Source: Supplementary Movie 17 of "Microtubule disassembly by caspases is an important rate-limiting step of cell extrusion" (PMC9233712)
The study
The authors film the pupal notum of Drosophila, a single-layer epithelium on the back of the thorax, and test what microtubules, actomyosin and caspases do in cell extrusion, the expulsion of cells from the layer.

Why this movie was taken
It compares control clones with clones made to express Spastin, a microtubule-severing protein. Left: control clones (act<y<Gal4, UAS-RFP). Right: clones with UAS-RFP and UAS-Spastin. Both carry Gal80ts, which blocks Gal4 until the shift to 29°C; RFP needs time to mature, so clones are hard to track at first. Green is E-cadherin-GFP (cell junctions); magenta is RFP (clone cells). White dashed lines outline the midline, a region where many cells normally die. In the matching figure, dots mark extrusions scored by the authors: orange inside clones, white outside. Pupae are about 16 h after pupal formation. The printed clock runs from 00:00 to 15:00 h:min over 181 frames (about 5 min per frame). Scale bar 25 µm.

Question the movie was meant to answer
Does expressing Spastin in clones affect how often cells are extruded, inside and outside the midline?

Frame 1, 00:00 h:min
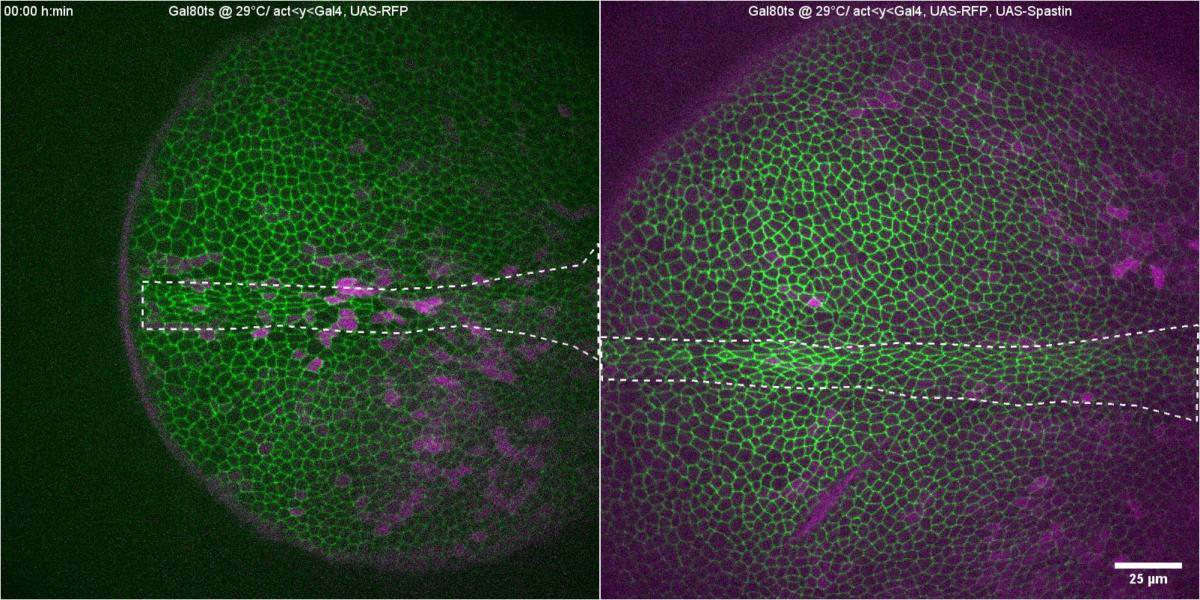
The pupal notum is a single-layer epithelium whose cells are held together by an apical belt of E-cadherin, coupled to actomyosin inside each cell. Tissue integrity depends on these belts staying continuous even when a cell leaves. In earlier work on this tissue, extrusion usually follows caspase activation: the cell's apical area shrinks over tens of minutes while its neighbours close in and rebuild contacts beneath the vanishing apex. Extrusions are concentrated in the midline. Microtubules probably help keep the apex open, so Spastin, by severing them, tests whether losing that support is enough to push cells out, including where death is normally rarer.

At this point both epithelia are intact, with an unbroken E-cadherin mesh and no obvious gaps. Midline cells are narrow and stretched along the body axis, with closely packed junctions, whereas lateral cells are more isotropic polygons. A few larger, rounder cells among them may be preparing to divide or belong to sensory organ lineages.

RFP is patchy and mostly faint, consistent with Gal4 only recently being released from Gal80ts. Spastin cells are especially hard to identify, and because RFP matures slowly, a dim cell may already carry Spastin. One frame cannot show extrusion rates, so this is the baseline.

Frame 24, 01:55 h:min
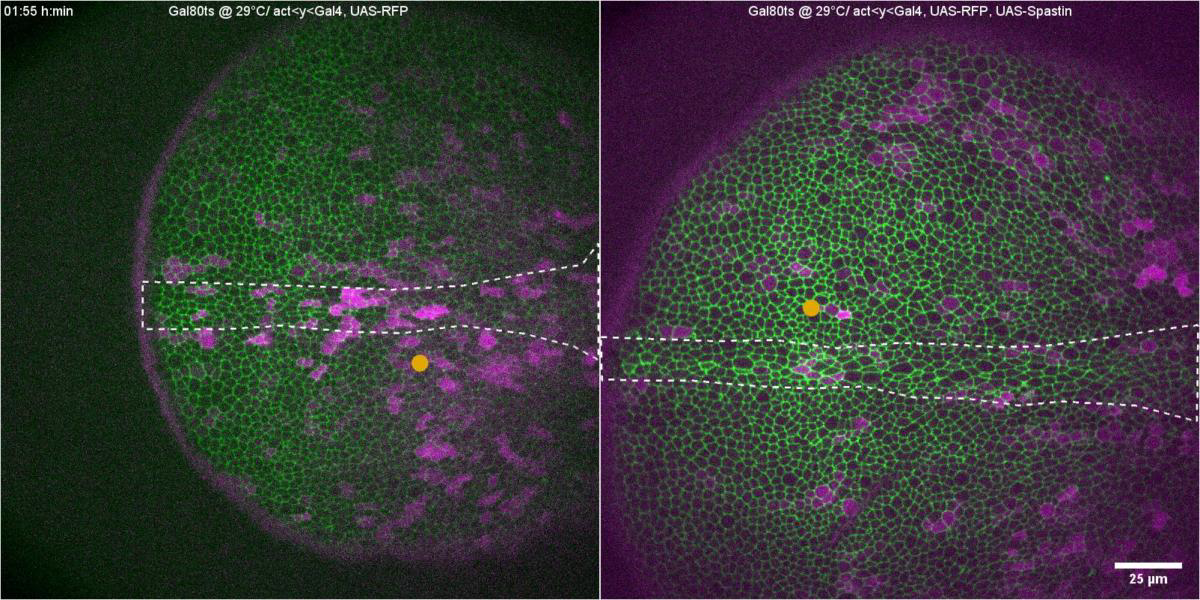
The notum is going through a round of division while extrusion begins. In lateral fields the median apical area of unlabelled cells has fallen from about 15 to 9–11 µm² and cell number has risen by roughly 30%, in both tissues, so daughters are sharing the surface. RFP has strengthened, so Gal4 is driving its targets in more cells. Many Spastin cells keep broad, rounded apices (the largest tenth exceed about 24 µm², against 17–20 µm² in unlabelled neighbours), while control clone cells resemble theirs. Losing microtubules could block spindle assembly and hold dividing cells in mitotic rounding, but without a spindle marker this is a guess, and unlabelled cells round up too.

Extrusion so far follows the normal pattern: unlabelled midline cells dominate, 12 in the control and 14 in the Spastin tissue, nearly all in the midline. Six clone cells are scored in each. Four of the six Spastin cells lie outside the midline, two of them beside it at nearly the same site (01:15 and now), against two of six in the control. Such numbers are too small to compare. The E-cadherin mesh stays continuous as neighbours reseal, and dim RFP means some unlabelled losses may already carry Spastin.

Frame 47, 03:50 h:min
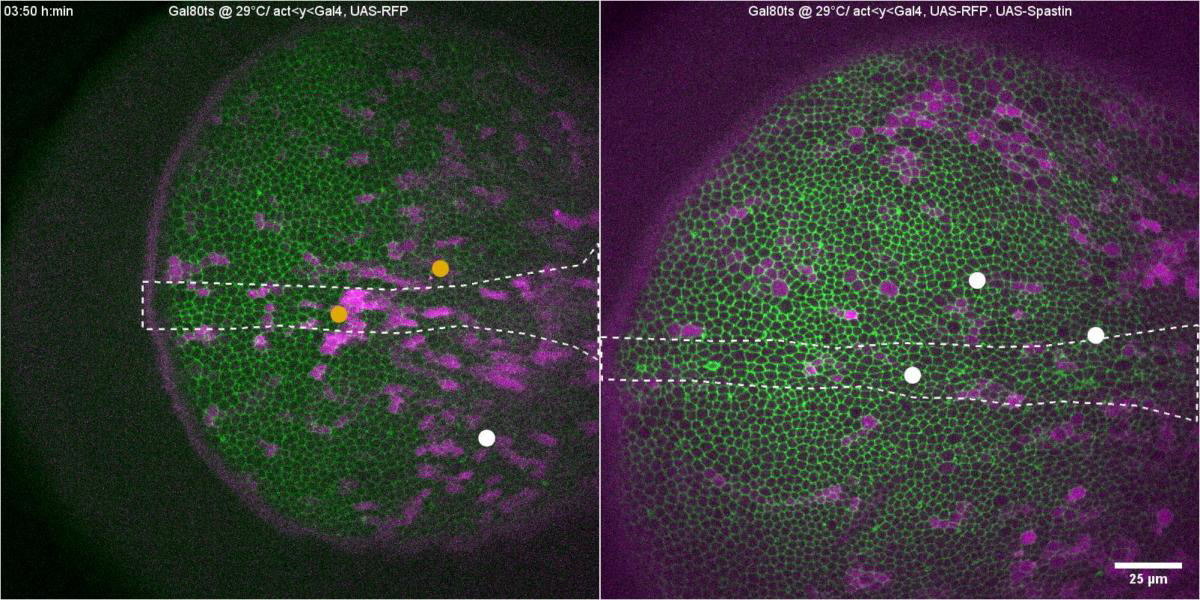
Extrusion is now frequent in both tissues, and the control shows how strong the background is. The control loses 35 clone cells, 24 of them in the midline: several around 02:15 beside the brightest RFP clone, then mostly in its posterior part. Losing clone cells therefore does not in itself indicate a Spastin effect.

The Spastin tissue loses fewer clone cells, 26, but 17 of these lie outside the midline, including scattered lateral events around 03:30. That would fit microtubule loss lowering the barrier where death is rarer. RFP cells are plentiful outside the midline in both tissues, very roughly 260 in the control and 210 in the Spastin tissue, so 17 exits against 11 is at most a modest excess. Unlabelled losses are also more frequent around the Spastin clones, 52 against 30, so a higher background or Spastin cells too dim to score remain possible.

The division round is ending, leaving unlabelled lateral cells at about 8–10 µm². Several Spastin cells stay broad and round nearly two hours on, longer than a normal mitosis, which strengthens the guess of spindle-deprived arrest. So microtubule loss evidently does not make every cell constrict at once. E-cadherin junctions remain continuous around the lost cells.

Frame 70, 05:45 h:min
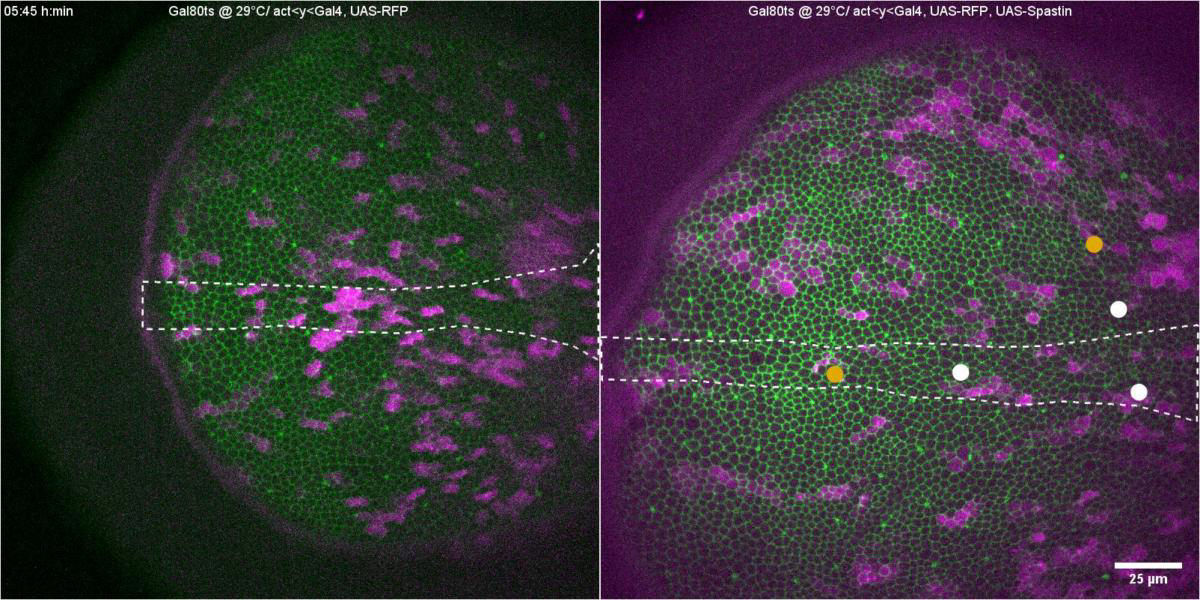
Spastin clone cells are now leaving about five times as often as control clone cells: 51 against 10, with 34 against 3 outside the midline, although both tissues carry similar numbers of RFP cells. Lateral Spastin exits come from many places: the broad-celled patch and its surroundings around 04:05–04:15, the opposite side near 04:30, and further sites around 05:10–05:30 and now. Inside the midline the Spastin clones also lose more, 17 against 7, so severing seems to add to the hotspot as well as to the lateral epithelium. This fits microtubule loss easing extrusion, but unlabelled cells leave often too, 58 in the Spastin tissue against 19 in the control, so a higher background, undetected clone cells or neighbour effects remain possible.

Most Spastin cells nevertheless stay in the layer. RFP now reveals larger groups of broad cells laterally and anteriorly, so severing probably raises the chance of extrusion rather than forcing every cell out.

Small, scattered apices rich in E-cadherin have become clearer, especially in the Spastin tissue. They are probably sensory organ lineages, whose asymmetric divisions produce very small apices in this tissue (PMC10323232), not extruding cells.

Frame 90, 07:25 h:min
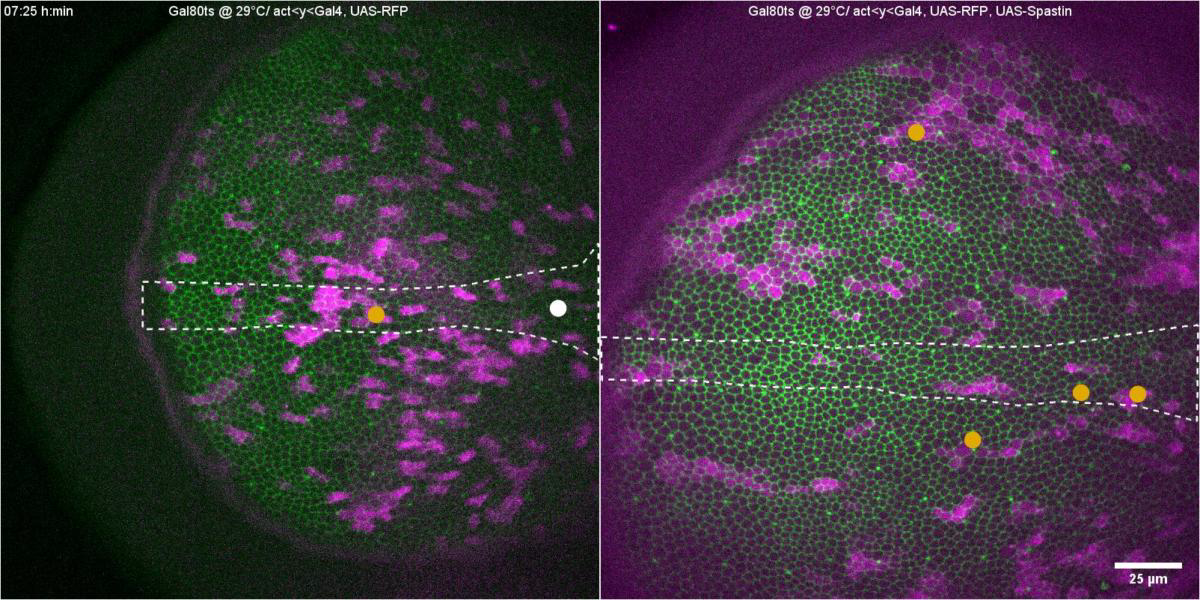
Spastin-expressing cells are now leaving far more readily than control clone cells: 53 against 3. Outside the midline the contrast is 37 against 1, with very roughly 440 RFP-positive cells there in each tissue, so clone position no longer explains it. Control clone cells leave only just beside the midline (06:15) and within it (07:00 and now), and all 12 unlabelled control losses are in the midline. Spastin clone cells leave from several lateral sites around 06:20–06:50, including the anterior broad-celled patch and the lateral row on the opposite side, with more from 07:00. They also leave the midline, 16 in all, three of them close together at 06:40.

Unlabelled losses in the Spastin tissue, still six at 06:00, fall to about nine per hour afterwards, against thirty per hour in the previous interval, while clone losses stay high. That points to a largely cell-autonomous effect; some earlier unlabelled losses may have been Spastin cells whose RFP was still too dim.

Probably, losing microtubules lets the apex constrict more easily; whether caspases act first cannot be seen here. Many broad Spastin cells still remain, so extrusion is still cell by cell, and E-cadherin junctions stay continuous as neighbours reseal.

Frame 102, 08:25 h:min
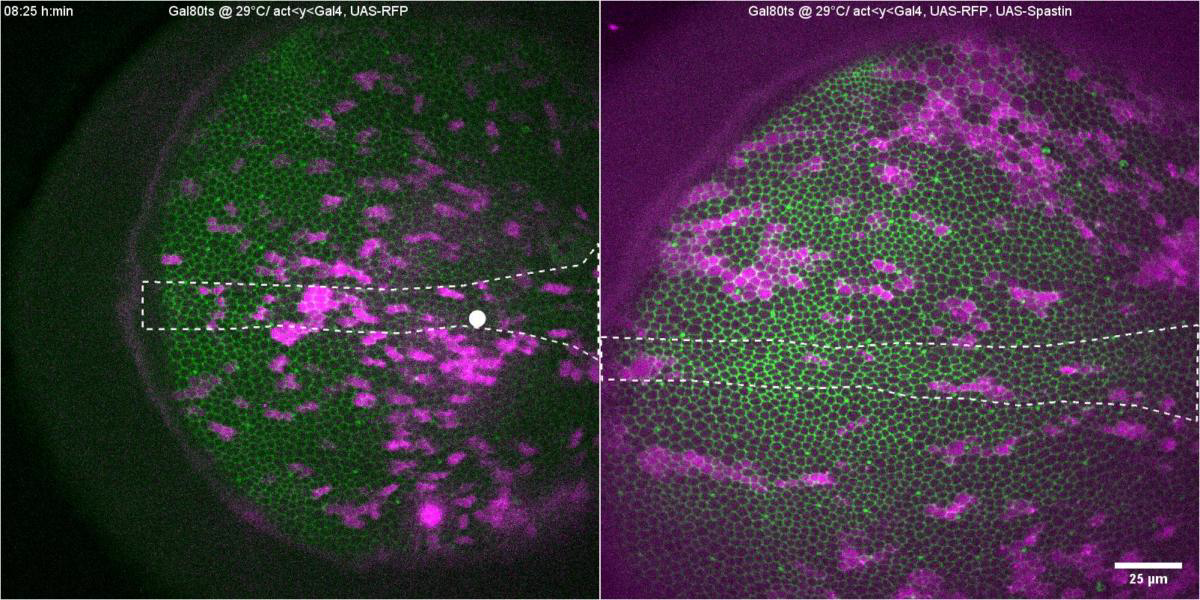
Spastin cells keep leaving the lateral epithelium as individuals. After 07:25, eighteen clone cells are scored, fifteen of them outside the midline. Many come from the lateral broad-celled patch and its surroundings (07:30, 07:45 to 07:55, twice at 08:15), others from the opposite side, including the lateral row (08:05). The control loses two clone cells, one just beside the midline at 07:45 and one within it at 07:50, and six unlabelled cells, all in the midline, although it has many lateral clone cells at risk.

Unlabelled losses in the Spastin tissue remain sparse, eight in the hour, close to the rate since 06:00, but six of them are lateral, where control tissue loses none. Clone cells are a minority, so an autonomous effect remains likely, while neighbour effects or undetected Spastin cells cannot be dismissed.

No Spastin cell is scored now, and most broad cells persist with intact junctions, consistent with microtubule loss raising a chance of extrusion. Blurred RFP moving beneath the lateral control epithelium, lacking junctions, is probably from fat-body or blood cells, not extrusion.

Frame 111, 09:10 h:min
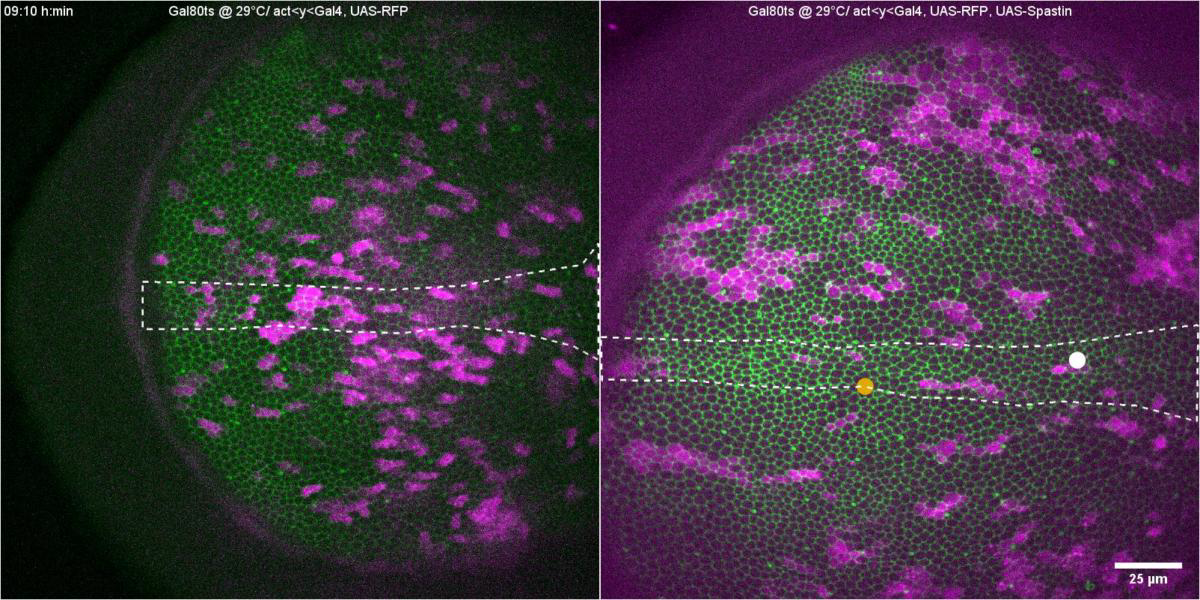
Spastin cells continue to drop out of separate clones as individuals, with most losses away from the midline. After 08:25, seventeen clone cells are scored: twelve outside the midline and five in it, several of those close to its border. Five fall at 08:30 alone, spread across the lateral broad-celled patch, the anterior patch, the posterior epithelium and the opposite side. Such scattered sites argue against one local wave of death and for each cell independently reaching the point of extrusion, probably because lost microtubules no longer help hold its apex open.

The control loses three clone cells, two at 08:45 and one at 08:50, and one unlabelled cell, all of them in the midline, so its extrusion stays within the normal hotspot. A compact, round RFP body stands beside the midline by now without being scored; it may be a dividing cell, a rounded corpse or a cell beneath the layer.

Seven unlabelled cells also leave the Spastin tissue, five of them in the midline, so these losses fit the normal hotspot better than those of Spastin cells do. Broad Spastin cells still persist within a continuous E-cadherin mesh.

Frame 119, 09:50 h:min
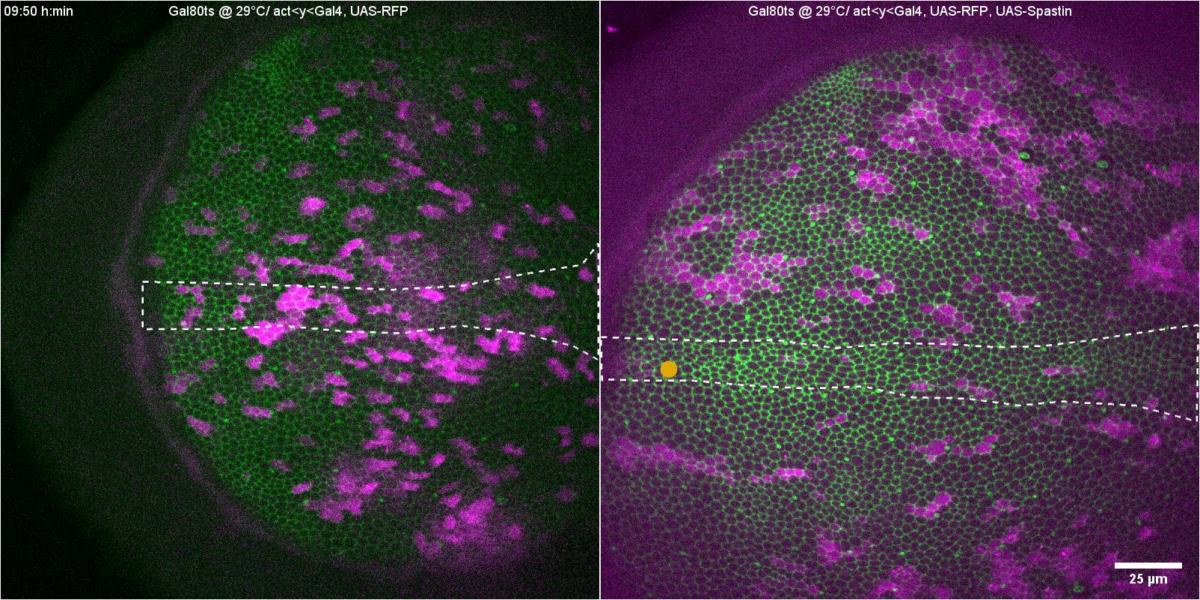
Spastin cells keep leaving the epithelium, but this interval is less lateral than before. After 09:10, ten clone cells are scored: five outside the midline (09:15, 09:20, 09:30 and two at 09:45) and five inside it, including one at its anterior end now. The control loses one midline clone cell (09:25) and one just outside (09:45). Extrusion in the Spastin tissue therefore seems to include both the normal midline hotspot and an added lateral component. The posterior midline Spastin clone, a compact group at 07:25, has shrunk to two small groups, whereas control midline clones persist.

The two lateral losses at 09:45 lie about 10 µm apart. In earlier work on this tissue, a cell starting to extrude triggers an ERK pulse that protects its neighbours for about an hour (PMC13687027). One could ask whether microtubule loss bypasses this safeguard, but close pairs among the Spastin exits so far are no commoner than if the same exits had come in random order, so this pair needs no special cause.

The compact RFP body seen at 09:10 shifts about one cell diameter toward a neighbouring clone without splitting visibly in two, so division is not shown. Two unlabelled cells leave the Spastin tissue, and E-cadherin junctions remain continuous.

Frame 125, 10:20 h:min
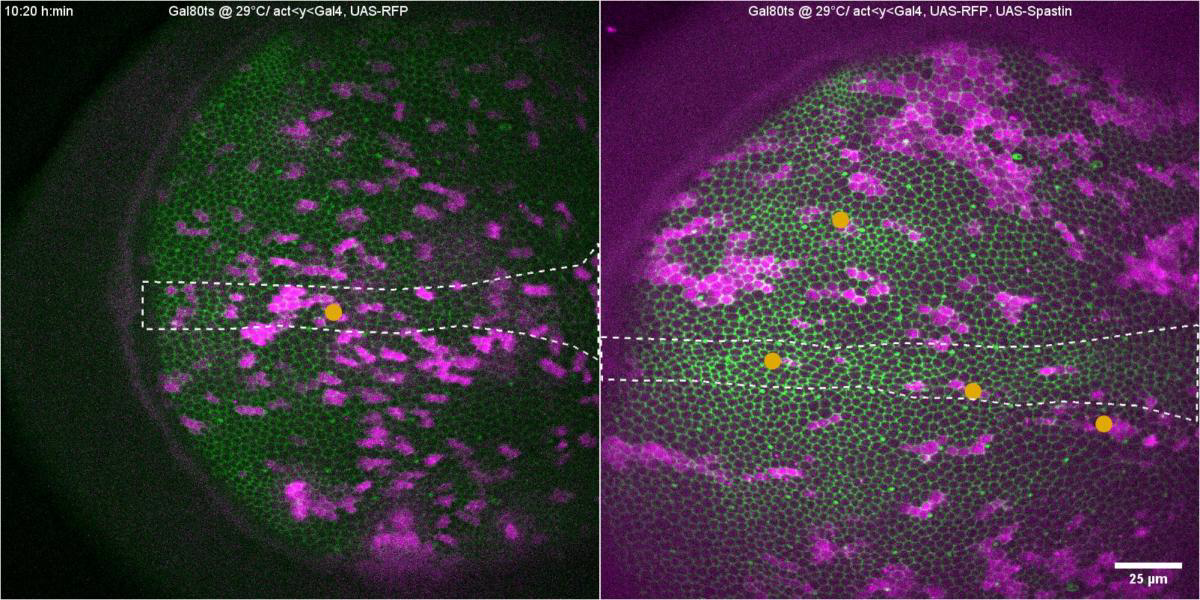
Spastin cells are leaving faster than in the previous interval, though no faster than between 06:00 and 07:25, and small clones are losing several members in quick succession. After 09:50, twelve clone cells are scored: seven outside the midline and five inside, with four at 10:00 and four more now. The control loses one midline clone cell now and one lateral non-clone cell at 09:55.

Some exits fall close together. Two Spastin cells about one cell diameter apart leave the posterior midline at 10:00 and now, and two about 10 µm apart leave a lateral clone at 10:00 and 10:05. Such pairs are about as frequent as expected from the density of exits, so they give no support to the idea that microtubule loss overrides ERK protection. Clonal sisters may also share their timing of Spastin expression; neither ERK nor caspase activity is visible here.

Only one unlabelled cell, lateral, leaves the Spastin tissue, again favouring a mainly autonomous effect. Large patches of broad cells persist, and E-cadherin junctions show no lasting gaps even near paired losses.

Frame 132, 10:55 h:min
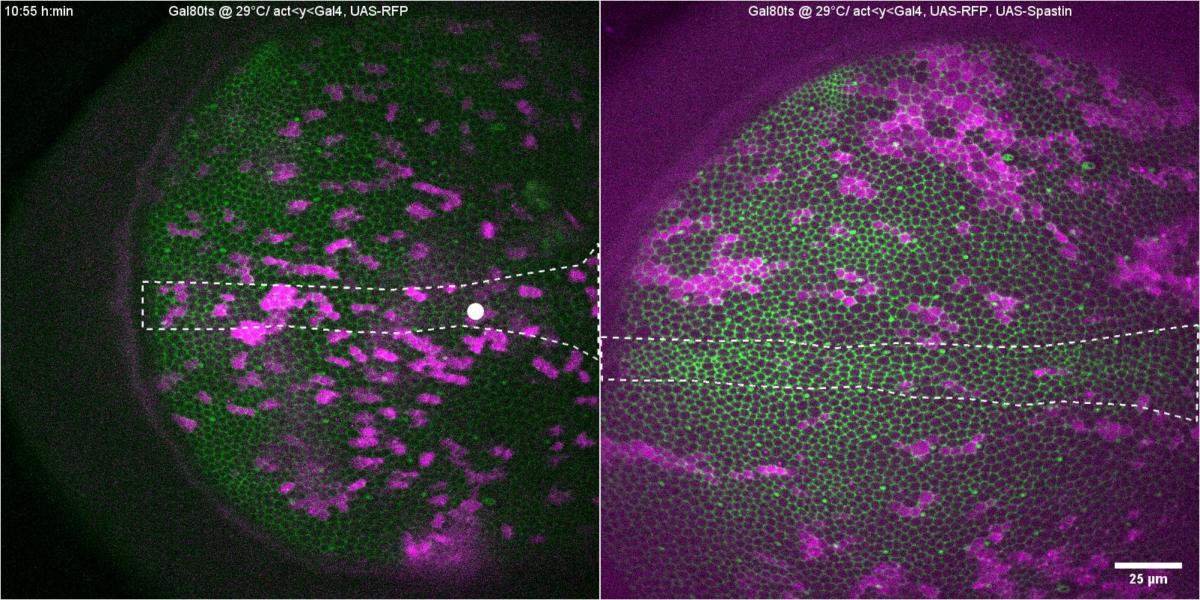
Spastin cells are again leaving mainly outside the midline. After 10:20, ten clone cells are scored: two in the posterior midline at 10:25 and eight outside it, seven of these on the same side of the midline. The control loses no clone cell, only two midline non-clone cells (10:35 and now) and one lateral one (10:45). No unlabelled loss is scored in the Spastin tissue, which again favours a mainly cell-autonomous effect.

Small clones supply these exits, with seven falling at 10:45–10:50. Two cells beside the posterior midline leave five minutes apart and about 9 µm from each other, which could reflect shared timing between sisters or simply the density of exits. One 10:25 exit coincides with a 10:20 site, so it may be an adjacent sister or the same cell scored twice.

The large broad-celled patches lose no scored cell from their interiors. Broadening is therefore probably not an immediate prelude to extrusion; local crowding or Spastin dose may set the timing. E-cadherin junctions remain continuous.

